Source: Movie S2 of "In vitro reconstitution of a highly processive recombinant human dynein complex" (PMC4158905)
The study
The authors produce the complete human cytoplasmic dynein complex, with all six subunits, from a single baculovirus in insect (Sf9) cells, and use purified proteins and microscopy to test how the motor behaves on microtubules and what regulates it.

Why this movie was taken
It is a microtubule gliding assay, a test of the activity of many purified motors together. No cells are present. TMR-labelled dynein was adsorbed non-specifically to the glass of a flow chamber (TMR channel not shown). GmpCpp-stabilised microtubules of porcine tubulin were then added with 2.5 mM ATP in low-salt motility buffer (no added KCl) and imaged by TIRF microscopy. The single greyscale channel shows HiLyte 488 tubulin; microtubules are polarity-marked, the plus end carrying more dye and so appearing brighter. The movie covers 500 s in 250 frames, so about 2 s per frame (the methods give 1-s acquisition intervals). Image width is 53.8 µm. No clock or scale bar is printed.

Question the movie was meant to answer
Is the purified recombinant dynein active on microtubules, and if so, with what directionality?

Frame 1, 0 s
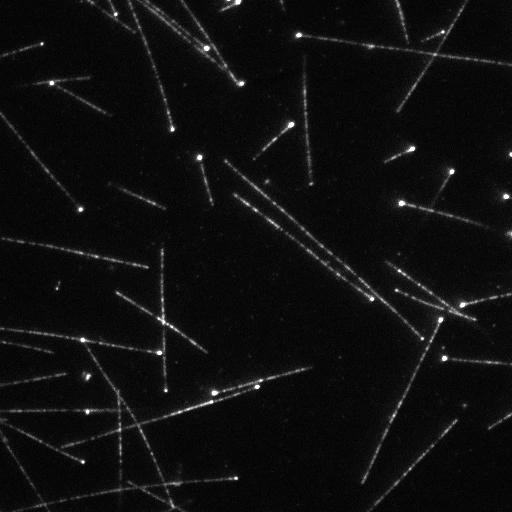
Dynein is a minus-end-directed AAA+ motor. Its motor domain, a ring of six AAA+ modules, hydrolyses ATP, swings a linker, and cycles the microtubule-binding domain, at the tip of a stalk, on and off tubulin. In cells it carries cargo along fixed tracks. Here the geometry is inverted: many human dynein complexes, unseen in this channel, stick to the glass, and the microtubules are free to move. If the motors are active, each should step toward the minus end and so push the filament the opposite way, plus end leading. The GmpCpp lattice, further stabilised by taxol in the buffer, barely depolymerises, so any displacement should reflect motor force rather than subunit turnover.

At this moment the microtubules are already held along the surface, sharply visible in the thin TIRF layer over lengths from about 3 to nearly 30 µm. Probably dynein binds them, helped by low salt, which strengthens the electrostatic contact with tubulin. Many carry one intensely labelled tip, the plus end, so their polarity can be read directly; others lack an obvious cap. The filaments point in all directions, with no common alignment to suggest flow. A few fade at one end, probably where that end lifts off the glass. ATP is present, so gliding may already be under way, but one frame cannot show it.

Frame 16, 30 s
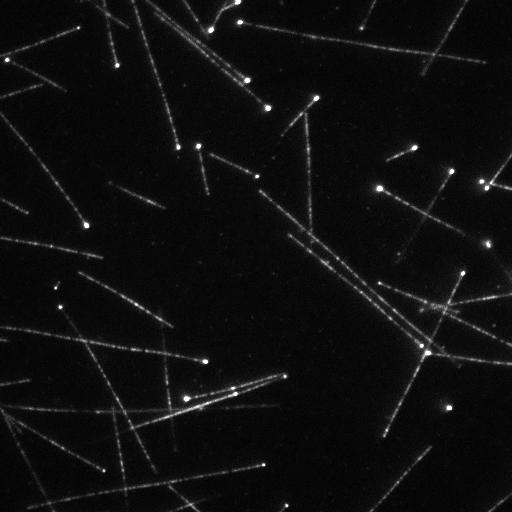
Surface dynein is active: it now glides most microtubules along their own length, and wherever a plus-end cap can be followed on a gliding filament, that cap leads. That is the direction expected if fixed motors step toward minus ends. The long upper microtubule advanced about 6 µm in 30 s, roughly 0.2 µm/s. Lattice speckles shift with the tips, so whole filaments translate rather than grow. Two antiparallel neighbours slide past each other, cap-first in opposite directions, which rules out flow or stage drift.

Speeds vary: some filaments covered only about 2 µm, and a few scarcely moved. One microtubule keeps its plus end in place while its other end fades in and out of the TIRF layer, so it is probably tethered at the cap with the rest loosely held. The laggards may be held by inactive or damaged dynein dragging against working motors, but the dynein is not visible here. Filaments cross without obvious stalling.

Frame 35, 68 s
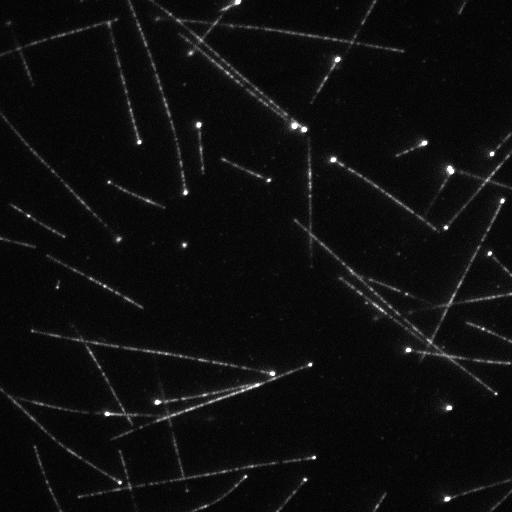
Surface dynein keeps driving the microtubules plus end first, with no sign of the motors running down: over these 38 s the fastest advanced about 8 to 9 µm, still near 0.2 µm/s. The long upper microtubule kept its length while both ends shifted equally, again translation rather than growth.

Speed still differs between filaments. Of two parallel neighbours, the trailing one caught up with the leader, so dynein is pushing them unequally, perhaps through different mixes of working and dragging motors. The tethered microtubule still holds its plus end fixed, and another has glided up to it. A short microtubule swung about 12° toward a steeper heading as it advanced, probably because few motors hold it and its tip is free to swivel until the next one binds.

Leading caps fade and brighten, probably as unsupported tips lift and are recaptured. Some microtubules that seemed uncapped may therefore have caps out of the TIRF layer: one showed its cap briefly at its leading end.

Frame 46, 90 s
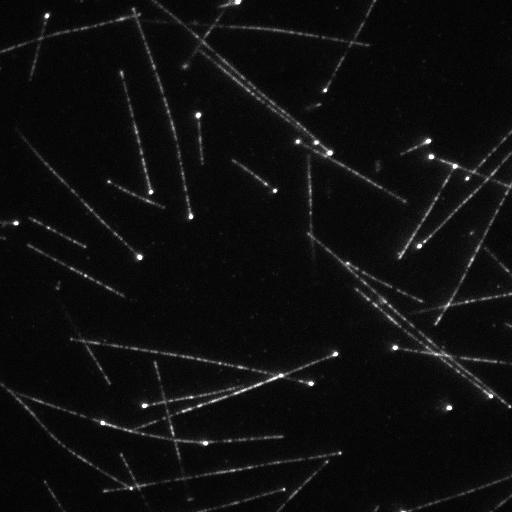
Surface dynein still drives plus-end-leading gliding at a steady rate: the faster microtubules moved 4 to 5 µm in 22 s, about 0.2 µm/s, while one short filament did not move at all. A capped microtubule slid past the tips of two filaments coming the other way, so crossing traffic is not a serious obstacle.

The tethered microtubule was captured along its length. Its cap stayed almost fixed while its visible part grew from about 5 to 11 µm between 70 and 76 s, then held constant. That is too fast for growth; the free part probably came down into the TIRF layer as more dynein bound it. It has barely advanced since, so something at the cap may still resist working motors.

Attachment is also reversible. A short capped microtubule landed, crept cap-first about 1 µm and disappeared, probably because too few motors held it. A slow, long filament suddenly shifted about 2 µm sideways, suggesting that a local attachment let go.

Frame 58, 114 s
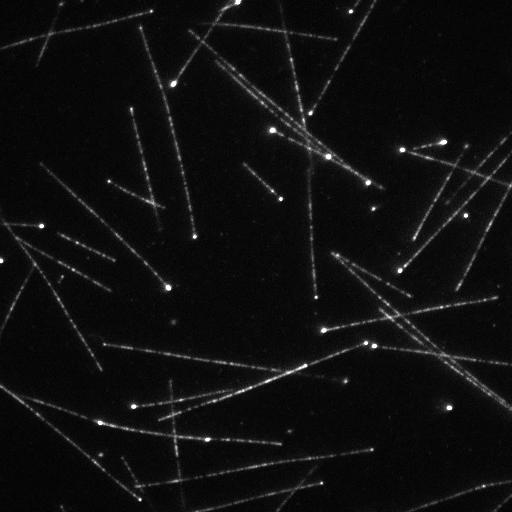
Surface dynein keeps gliding microtubules plus end first at up to about 0.2 µm/s (4 to 5 µm in 24 s), while one short filament remains fixed. Opposing filaments slide past each other, overlapping, each cap-first.

Motors are also recruiting loose ends. On the filament crossing the lower-right bundle, a capped end came into view about 7 µm ahead within 4 s, then advanced only about 2 µm in the next 20 s. At left, another's visible length roughly doubled to about 20 µm while its rear moved under 2 µm. GmpCpp lattices could not grow that fast; the front ends probably came down into the TIRF layer and bound more dynein.

Short filaments hold on less well. One landed, glided cap-first about 2 µm in 12 s, then vanished; another, about 5 µm long, left between 106 and 110 s. Fewer bound motors probably make simultaneous release more likely.

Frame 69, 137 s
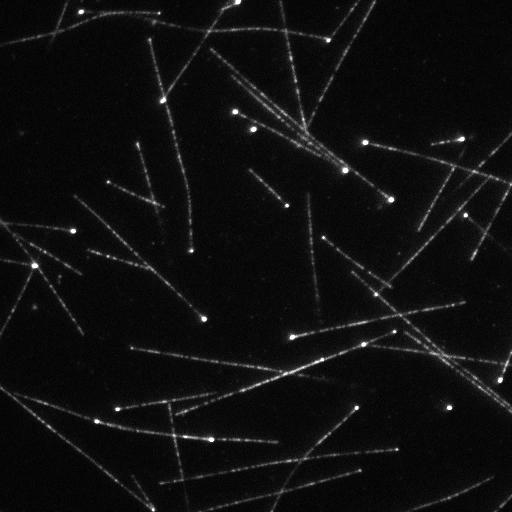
Surface dynein keeps pushing microtubules plus end first, the fastest covering about 5 µm in 23 s (0.22 µm/s), so motor output has not declined. One short filament remains immobile.

Crossings still do not stop dynein-driven gliding. In the upper centre, one capped microtubule advanced about 2 µm in 10 s, then its plus end could no longer be seen to advance where several filaments intersect. Its lattice speckles nevertheless kept moving toward that end at 0.12 to 0.16 µm/s, so motors behind the crossing were still propelling it. The front probably rode up over the other filaments and out of the TIRF layer.

Dynein also captured another loose end: near the bottom, a plus end appeared about 5 µm ahead within 2 s, then advanced only about 1.4 µm in 13 s. That jump is landing, not growth. The reverse occurred centrally, where a gliding microtubule's leading tip abruptly dimmed, probably lifting off.

Another microtubule bent behind its leading plus end as it advanced, suggesting that dynein pushes or steers its front and rear unequally.

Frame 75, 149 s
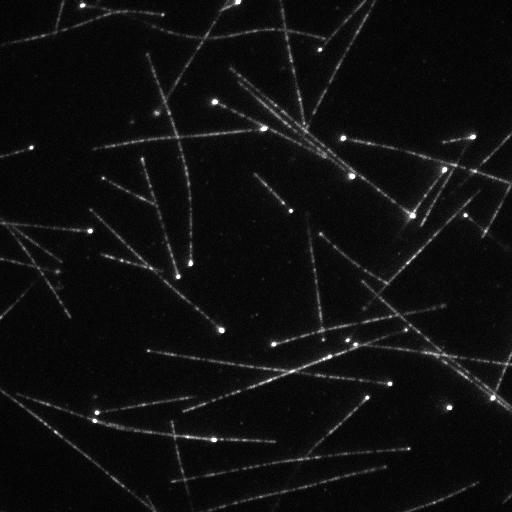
Dynein on the glass captures one microtubule in full view here, and gliding follows at once. At 137 s only its plus-end cap was visible, lying almost still among the central filaments, so it was probably anchored at that end with the rest out in solution. About 18 µm of lattice then came down within roughly 2 s. Both ends have since shifted about 0.6 µm, cap first (near 0.15 µm/s). A tethered tip apparently gives little propulsion until dynein binds along the lattice, and here the tether gave way once enough motors engaged.

The short filament that had lain motionless since the start also came free. From about 140 s it began to glide with its bright tip leading, covering nearly 0.8 µm by 149 s. Its whole lattice had been on the glass throughout, so it was probably held by an inactive motor or a nonspecific bond rather than short of dynein.

A second microtubule, at right, landed cap first, then about 6 µm of lattice. Two gliding filaments had their dim leading ends pulled back to the surface, revealing caps. Dynein's output is unchanged, with the fastest filaments covering 2.4 to 2.9 µm in 12 s. A few caps remain fixed.

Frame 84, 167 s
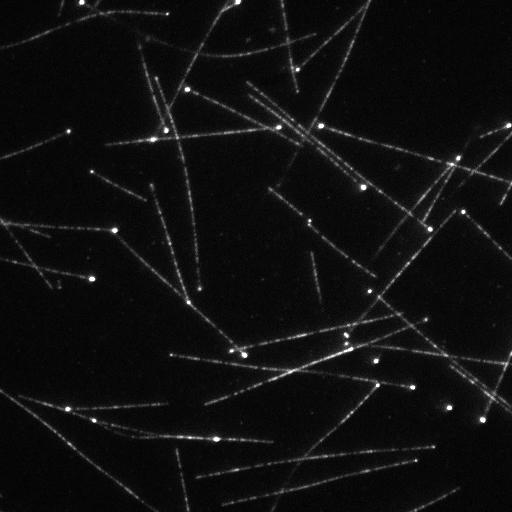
Surface dynein keeps gliding microtubules plus end first, and the fastest advanced 4 to 4.5 µm in 18 s (up to 0.25 µm/s), so output has not fallen.

A central microtubule shows that motors along only part of the lattice are enough. From about 161 s its front half faded out, probably lifting off the glass, and its visible length fell from about 13 to 6 µm. Its rear nevertheless kept advancing near 0.23 µm/s, so dynein under the remaining attached part probably still drives it at full speed.

Nearby, two oppositely oriented microtubules met almost cap to cap. The shorter had been gliding at about 0.16 µm/s but then nearly stopped, suggesting that head-on contact can block motion even though oblique crossings usually do not.

Capture remains reversible. At right, a capped filament's visible length jumped from about 6 to 20 µm within 4 s, then its rear dimmed again, probably because too few motors held it. One isolated cap still has not moved.

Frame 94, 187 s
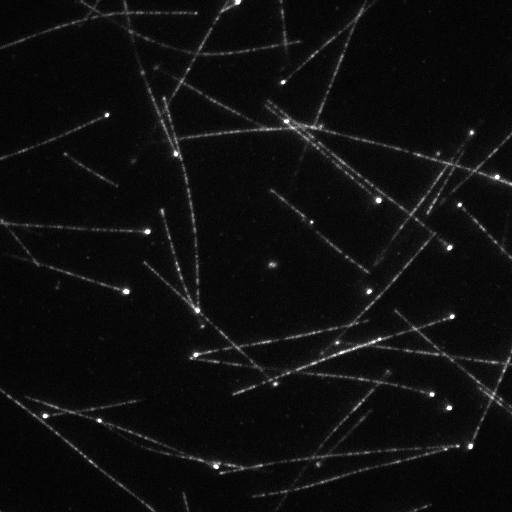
Surface dynein still drives plus-end-leading gliding without slowing, with the fastest microtubules covering about 4.3 µm in 20 s (0.22 µm/s). Two anchored caps remain still.

Head-on contact need not block motion. Two opposing microtubules in the upper centre, their caps initially about 4.4 µm apart, met near 177 s and slid past each other, each continuing cap first. Dynein's reach and the filaments' flexibility probably let them pass. The short microtubule that stopped near the centre has still not moved, even though the opposing plus end has crept past its cap. It lies on the glass along its length, so something local, perhaps an inactive motor, probably now holds it rather than the collision itself.

Release shows more clearly. A central microtubule's visible length grew from about 5 to 13 µm within 4 s, held for a few seconds, then faded and left, so even long contact need not secure it. At lower left, the front of a long filament partly lifted, swung and came back down with its bright spot about 3 µm to the side, probably after local motors let go. Its rear stayed nearly in place, so the remaining attachments apparently kept it from escaping.

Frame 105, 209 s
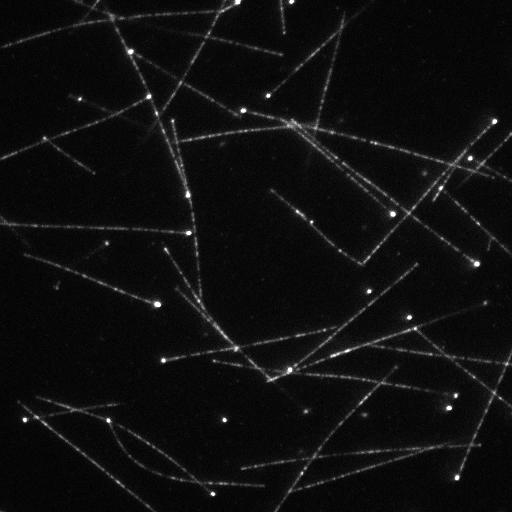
Surface dynein still drives plus-end-leading gliding at an unchanged rate: the fastest microtubules covered 4.4 to 4.8 µm in 22 s (about 0.2 µm/s), while the two anchored caps stayed put. A third plus end landed near 197 s and has not moved, so tip-only binding again yields no propulsion.

Partial attachment, however, is enough. One central microtubule's leading end lifted out of the TIRF layer around 197 to 201 s, yet its rear kept advancing (3.8 µm overall); by 205 s the front was recaptured, cap first. Below it, another's front dimmed after 201 s while its lattice speckles moved about 4 µm. Near the top left, a dim leading end also brightened into a cap, supporting my idea that some "uncapped" filaments are just lifted.

At lower left, one microtubule bowed into a loop. Its plus-end cap, which had been leading, is now carried about 1 µm backward, against its own gliding direction, in step with the antiparallel filament it touches. Probably the tip is caught on that filament while dynein under the rest keeps pushing plus end first, so the lattice buckles.

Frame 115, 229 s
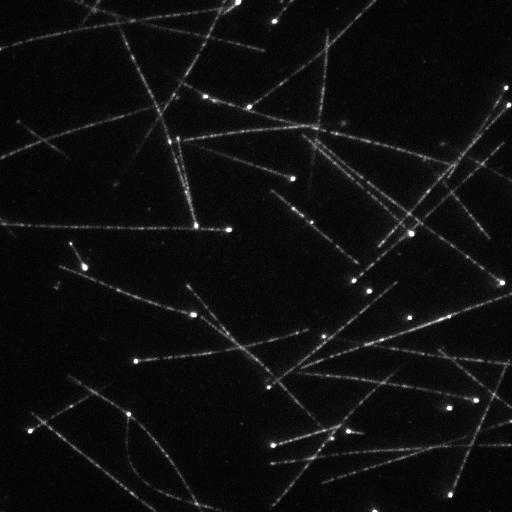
Surface dynein still glides microtubules plus end first without slowing: the fastest advanced 4.2 to 4.6 µm in 20 s (0.21 to 0.23 µm/s).

The central microtubule again shows that partial attachment suffices. Its raised front came down between 209 and 213 s, then its cap advanced about 3.3 µm in 16 s, near 0.2 µm/s, in step with the rear. Probably motors under the rear had kept it moving while the front hung free.

Fresh captures begin gliding quickly. A microtubule about 9 µm long landed by 213 s and then moved cap first at about 0.2 µm/s; another, about 7 µm, landed at 225 s and advanced within 4 s.

Tip-only binding stays unproductive, and its lifetime varies widely. The plus end that landed near 197 s is still in place and has not moved, like the older fixed caps, whereas another touched down at about 209 s and was gone 2 s later. At lower left, the looped filament's cap was carried backward another 2 µm while staying on its gliding neighbour, supporting the idea that it is caught there.

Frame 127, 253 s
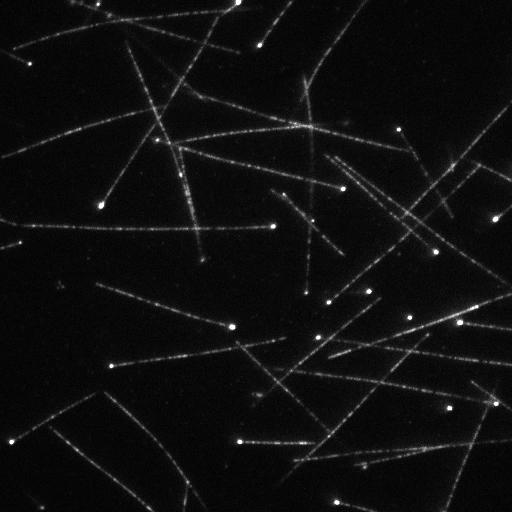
Surface dynein still drives plus-end-leading gliding without slowing: the fastest microtubules covered 4.7 to 5.4 µm in 24 s (about 0.2 µm/s).

Recapture again reveals polarity and partial attachment. The vertical central microtubule's raised front came down by 237 s, lengthening its visible part by several micrometres, and its tip then advanced about 3.2 µm in 16 s, matching the pace of its rear. Two apparently uncapped filaments, at upper left and at right, showed caps at their leading ends once these settled, so motors had been driving them correctly oriented while their fronts floated.

At lower left, the looped filament's lattice faded within about 10 s, probably lifting away, yet its tip rode the neighbour for about 2.8 µm until 245 s, then disappeared. This strengthens the case that the tip was caught on that filament, then probably released.

A short, stationary capped microtubule at left also let go by 245 s, whereas three isolated caps remain fixed, perhaps on inactive motors.

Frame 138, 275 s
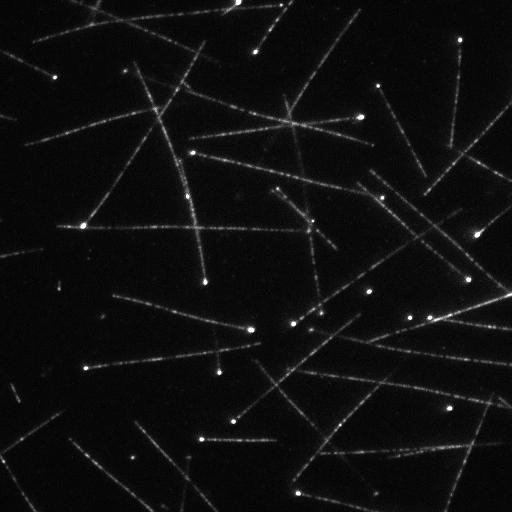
Surface dynein still glides microtubules plus end first without slowing: the fastest moved 4 to 5 µm in 22 s (up to 0.23 µm/s), others only 2 to 3 µm.

A new capture near the upper right adds the trailing-end case. A short piece of lattice stayed nearly still until 261 s; by 265 s about 11 µm lay on the glass above it, and the filament then moved cap first at about 0.25 µm/s. Probably dynein had held the minus end alone, so gripping either tip seems to give little propulsion until more motors engage the lattice.

At upper centre, two microtubules' dim leading ends settled and revealed caps, again confirming their polarity.

One long filament now has a bright spot at its trailing end too, keeping a constant distance of about 20 µm from the leading cap. A short, angled lattice showed there from 261 to 271 s, so this is probably a second microtubule's cap hitched to the rear, not reversed gliding.

Several isolated caps remain fixed.

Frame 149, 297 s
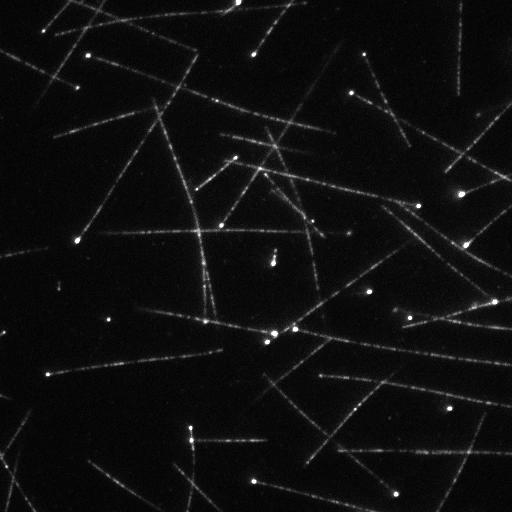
Surface dynein still glides microtubules plus end first without slowing: the fastest moved 4.8 to 5.6 µm in 22 s (up to 0.25 µm/s), while three isolated caps stayed fixed.

The hitched-microtubule idea gains support. The bright spot at the long filament's trailing end kept pace with its leading cap, and from 289 s about 5 µm of angled lattice was visible behind that spot. Probably a second microtubule's plus end is stuck to the first and towed by it; the bond itself is unseen.

Motors also pulled down floating fronts. At right, a cap appeared about 10 µm ahead within 4 s, then advanced about 2 µm in 14 s. A second front, in the upper centre, landed similarly by 297 s. Both filaments had seemed uncapped. Conversely, one lower central microtubule lost its cap from view while its rear advanced about 4 µm, so partial attachment again suffices.

Near the centre, two opposing plus ends passed each other around 293 s without stopping.

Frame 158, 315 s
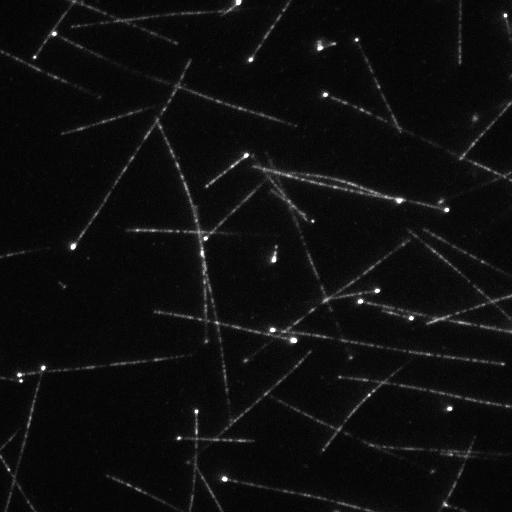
Surface dynein still glides microtubules plus end first without slowing, the fastest advancing about 4.2 µm in 18 s (0.23 µm/s).

The hitched microtubule came off its tow. Until about 303 s its plus end moved with the long filament at roughly 0.2 µm/s; then the long filament's rear slid past and went on, and the short one all but stopped, although about 5 µm of its lattice lies on the glass. Its earlier motion was therefore probably borrowed from its neighbour, not driven by its own motors.

One isolated cap right of centre stayed still until about 303 s. Then at least 5 µm of its lattice came down, and it crept cap first at roughly 0.08 µm/s. Inactive motors are not needed to explain every such cap: this one probably just lacked motors along its lattice. A neighbouring cap barely moved even after a few micrometres settled, so it may be held more firmly.

A microtubule whose raised front landed beside a gliding neighbour shows unequal drive. From 303 s its cap advanced about 1 µm while the neighbour's moved 1.9 µm, and its lattice bowed sideways behind the cap. Motors at the rear probably push against a hindered tip. Attachment still reverses: at right, a capped microtubule vanished between 305 and 309 s.

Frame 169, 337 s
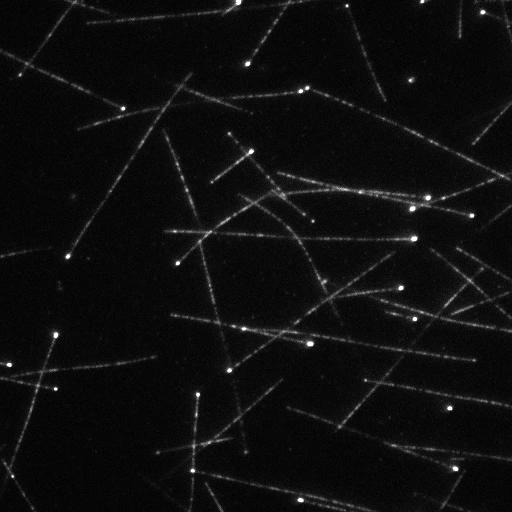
Surface dynein still glides microtubules plus end first, the fastest moving about 4.2 µm in 22 s (0.19 µm/s), little different from before.

Floating fronts continue to be captured. A horizontal microtubule left of centre went from about 12 to 26 µm of visible length, its cap reappearing between 325 and 329 s and then advancing at about 0.17 µm/s, close to its rear's pace. That cap was last seen near 307 s and has come back about 3.6 µm farther on, so motors under the rear drove the filament while its front floated. A nearly fixed isolated cap beside it vanished in the same 4 s. It was a separate plus end, since both caps had been visible together, and was probably dislodged. Near the top, another front landed by 333 s; its cap is now almost touching an opposing one.

The bowed microtubule supports a hindered tip. Until 325 s its cap kept pace with its neighbour, but by 329 s it had sprung sideways as the bow relaxed. Motor force had probably loaded the lattice elastically until the tip slipped free.

Release also persists: one steep, capped filament left between 323 and 325 s.

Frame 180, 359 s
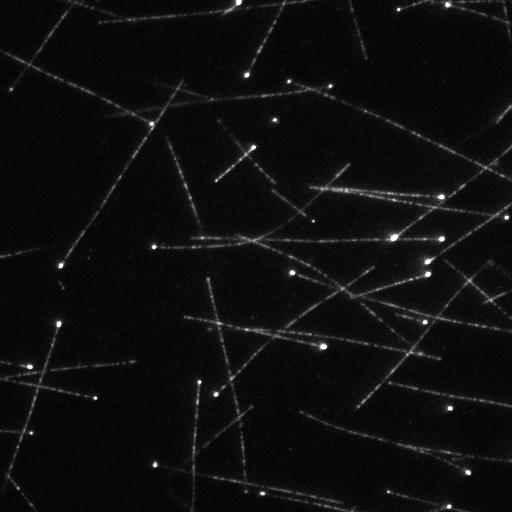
Surface dynein still glides microtubules plus end first without slowing, the fastest moving about 4.3 µm in 22 s (0.2 µm/s). Near the top, the two almost touching plus ends passed each other by about 349 s, again showing that head-on contact need not block motion.

Unequal drive now separates filaments. What looked like one long, steep microtubule left of centre opened a gap: its lower part advanced about 4 µm cap first, while the upper moved under 1 µm. These were probably two filaments lying end to end; a break under motor tension is possible but was not seen.

At right, one microtubule's heading swung by nearly 20° after 349 s, probably as its leading tip was caught by off-axis motors. Nearby, a raised front was captured by 341 s, but its cap then crept at only about 0.08 µm/s.

Productive motors do not guarantee attachment: near the bottom, a capped filament gliding at about 0.18 µm/s vanished between 351 and 355 s.

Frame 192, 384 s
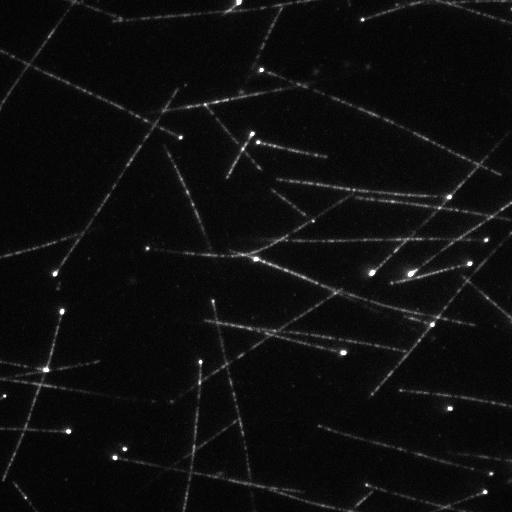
Surface dynein still glides microtubules plus end first without slowing, the fastest covering about 4.7 µm in 25 s (0.19 µm/s).

At right, two parallel microtubules again show unequal drive: one advanced about 4.7 µm, its neighbour's cap only 0.8 µm. The neighbour's rear settled between 376 and 380 s, exposing roughly 6 µm more lattice, yet the cap has not moved since. A hindered tip can apparently resist motors even when dynein has plenty of lattice to bind.

Partial attachment suffices elsewhere. A steep-running microtubule near that pair lost its front from the TIRF layer after 359 s; its cap returned by 380 s and now lies about 4.4 µm ahead.

A capped filament about 5 µm long in the upper centre moved little but rotated steadily by nearly 20°, probably because few motors hold it and they pull unevenly. Beside it, a capped microtubule about 7 µm long landed by 384 s, so free filaments are still being captured.

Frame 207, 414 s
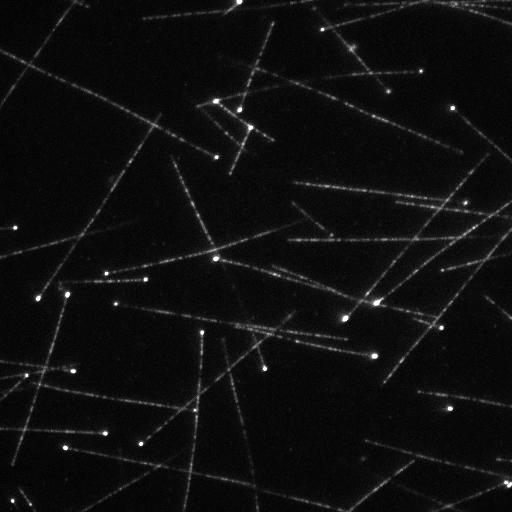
Surface dynein still glides microtubules plus end first without slowing. The fastest, the short filament that had just landed at 384 s, covered about 6 µm in 30 s (0.2 µm/s). Its cap met the rotating neighbour's cap, passed it and turned about 20° onto a new heading, probably as dynein beyond the crossing bound its tip off-axis.

The short central microtubule that had been stuck since about 166 s finally moved. From about 391 s it glided cap first, covering roughly 2 µm by 411 s. Its lattice had lain on the glass all that time, so its motors were probably opposed by a local bond that has now broken.

The steep filament left of centre supports the two-microtubule reading of the gap seen at 359 s. Between 410 and 414 s a cap appeared about 12 µm ahead of its visible front, joined by faint lattice in line with it. A fragment broken off behind the original plus end should carry no cap.

Motors also captured the front of a microtubule in the upper centre: its cap appeared by 394 s about 10 µm ahead, then advanced at 0.17 µm/s. Conversely, a long filament nearby lost its cap from view after 404 s while its rear advanced about 4.6 µm over the interval. Two isolated caps remain fixed.

